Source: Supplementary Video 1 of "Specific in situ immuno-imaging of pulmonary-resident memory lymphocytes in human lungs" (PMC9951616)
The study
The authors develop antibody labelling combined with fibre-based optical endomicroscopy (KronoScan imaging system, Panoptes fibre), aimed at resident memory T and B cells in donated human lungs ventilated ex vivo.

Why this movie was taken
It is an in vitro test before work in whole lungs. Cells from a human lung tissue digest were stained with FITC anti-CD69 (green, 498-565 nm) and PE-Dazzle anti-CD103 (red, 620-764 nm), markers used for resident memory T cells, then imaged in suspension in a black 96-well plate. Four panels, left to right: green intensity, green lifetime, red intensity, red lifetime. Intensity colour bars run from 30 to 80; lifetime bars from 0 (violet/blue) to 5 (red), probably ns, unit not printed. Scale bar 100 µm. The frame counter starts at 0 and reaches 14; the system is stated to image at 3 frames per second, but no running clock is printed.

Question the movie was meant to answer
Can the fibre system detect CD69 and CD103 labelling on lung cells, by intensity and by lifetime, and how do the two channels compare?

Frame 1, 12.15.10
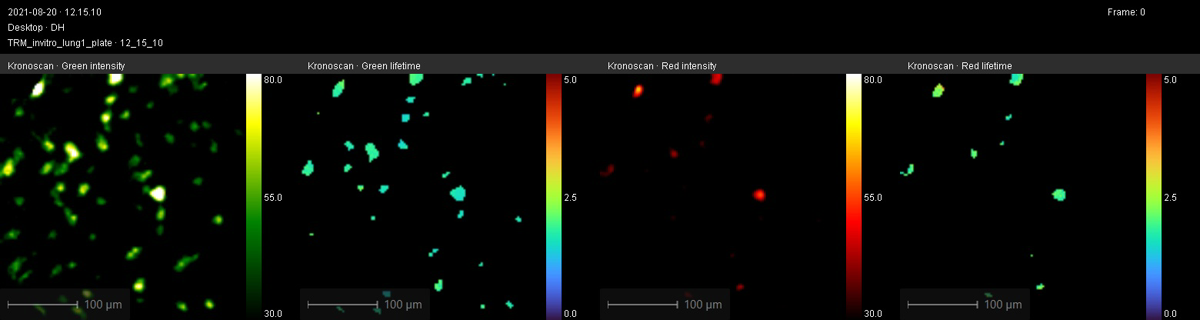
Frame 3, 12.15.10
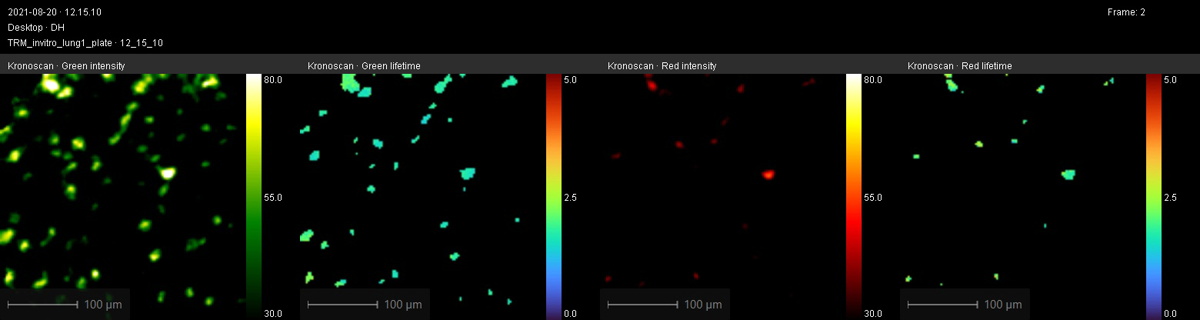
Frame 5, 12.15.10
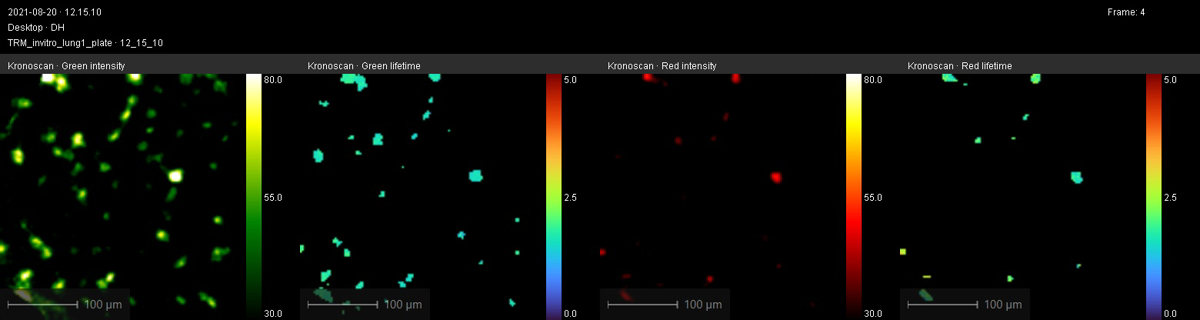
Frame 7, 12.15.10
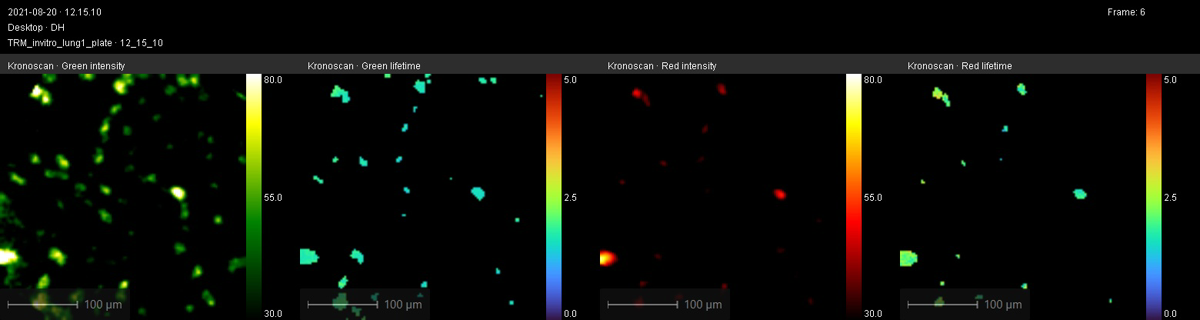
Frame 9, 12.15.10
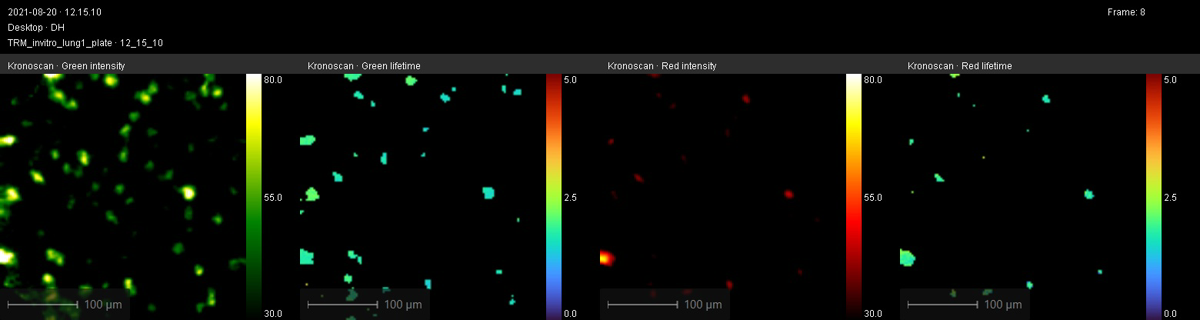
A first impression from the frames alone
One CD69-channel body stays fixed to the fibre while everything around it moves, then is gone after the light burst. Seen: in the close-ups a roughly 10 µm body keeps the same place, within about 2–4 µm as read by eye, in every frame from 1 to 13 (counter 0–12). The small satellite of the mid-field cell, at nearly the same scan level, moves about 50 µm over the first ten frames. In frame 6, when the mid-field cell is smeared, this body stays in place. It is not evident at that place in frames 14 and 15, although the saturated band ends above it. The earlier notes say cells at one scan level mostly move together, and this body is a clear exception. Inference: it may be a cell or debris stuck to the fibre face and knocked off by the jolt around the burst. A bright fibre core is less likely because it should persist. If it is stuck, it gives a fixed reference showing that the cells or fluid move past the fibre face, and that scan-mirror error is not the main cause. It would also be a carry-over risk for counting cells in whole lung.

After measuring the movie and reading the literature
Labelled lung cell stays fixed to fibre view
In a dish of labelled lung cells, one cell-sized green body stays fixed in the fibre's view for 13 frames while its neighbours shift, and it is gone after a burst of light, which best fits a labelled cell or fragment stuck to the fibre tip.

What is not tested comes first. No frame shows the body attaching or coming off, no blank well with this fibre is available, and cell cannot be told from debris. The claim kept is narrow: 1 body fixed in 13 of 13 frames and absent in 2 of 2 later ones, with a like body in the one other lung-cell well.

The fibre was looking at labelled lung cells in a plate well, and nearly everything in view shifts from frame to frame. One green body about 10 µm wide does not. In frames 1-10 its centre varies by about 0.5 µm, and over 13 frames it stays within about 3 µm, while the bright double-signal cell wanders 78 µm across. Shuffling frame positions 1000 times never produced such a site. In frames 14 and 15 the site is black, although the bundle outline is in place and other cells are visible. A second, looser body near the lower edge is also gone, so "one body" needs correcting.

The best reading is a labelled cell or fragment held at the fibre face. Its green lifetime mostly matches the free cells, although in frame 13 the others read higher and it does not. A defective core is unlikely, because the same pixels hold no persistent spot in three other recordings that day. A cell on the well floor under a still fibre is not excluded.

Video 2 gives a converse case: no body is fixed at (191, 171) before its burst, and one is in all of frames 11-21. But two wells with one burst each cannot establish cause. In the two blood-cell wells, bursts came without any isolated fixed body appearing or leaving, so the link does not extend beyond the labelled lung cells. That the bursts mark handling of the fibre is inference.

The first reader's further point holds in part. Scan-mirror error would move this body too, so the other cells' motion is real movement relative to the fibre; fluid or fibre is undecided. Carry-over was not seen.

The paper's text as searched, Figure 4, Supplementary Figure 7 and the other supplements do not report it. Figure 4B appears to be frame 15, after the loss. The nearest paper opened put microspheres on a fibre end on purpose. The biology is ordinary: cells stick to surfaces. The modest lesson is that position over time can flag a body that belongs to the fibre, which a single frame cannot.

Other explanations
1. Bright fibre core, or dust in fixed optics (6%). For: fixed in fibre coordinates; weak correlation with surround. Against: absent in 2 of 2 later frames with the outline unmoved; no persistent spot at the site in Videos 2-4; FITC-like lifetime. Video 5's spot shows what core-like behaviour looks like: lifetime 2.5-3.1, dark neighbour, brightness following tissue (r = 0.86), though debris is not excluded there.
2. Cell on the well floor under a still fibre with fluid flowing (10%). For: also stationary; a fibre shift would explain the loss; the field does change between frames 13 and 15. Against: needs a motionless fibre, whereas the field jumps in several directions. Not excluded.
3. Different cells occupying the site in turn (1%). Against: about 0.5 µm jitter, null 0/1000.
4. Detector recovery hiding the body after the burst (2%). Against: in frame 15, with no band, cells show on the right and the site is still 0.
5. Splicing, display carry-over or bleaching (1%). Against: successive frames differ by 7-20 grey levels up to frame 13, the peak varies, and it does not decline before loss.

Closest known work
Nearest opened: PMC6363193 (by keyword), a related dual-colour lifetime endomicroscope. Same: fluorescent bodies sitting on a fibre's distal end. Differs: microspheres loaded on purpose in etched pits of a 19-core fibre. 
PMC6485003 (opened by keyword): Panoptes fibre; suspended bacteria twinkle between cores and may adhere to alveolar tissue; not to the fibre face.
PMC12251131 (opened by keyword): motion artefacts in pulmonary lifetime endomicroscopy; no tip-fixed object in the passages read.
PMC9951616 (source, opened by keyword): same recording, body not mentioned.
Left as new: only the unplanned case of labelled lung-digest cells or debris held at a bare fibre in this dataset. Seven searches found no title or abstract on it; probe fouling is established practical knowledge, not a printed source I opened.

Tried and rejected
Fixed core: same pixels read in Videos 2-4, no persistence. Generality of the burst link: fixed-site scan before and after bursts in Videos 3 and 4 found no isolated fixed body, so the link was narrowed to the two lung-cell wells (that scan leaves out the lowest rows and, in Videos 3-4, uses every tenth movie frame). Video 5 spot as a carried-over cell: set aside because of tissue-like lifetime and r = 0.86 with the tissue. Video 6 spot: tissue too still. First cross-movie crop misaligned for two movies and redone. First lifetime readout included black edge pixels and was redone. Red rise in frames 11-13 not claimed for the body, because red cells touch it.

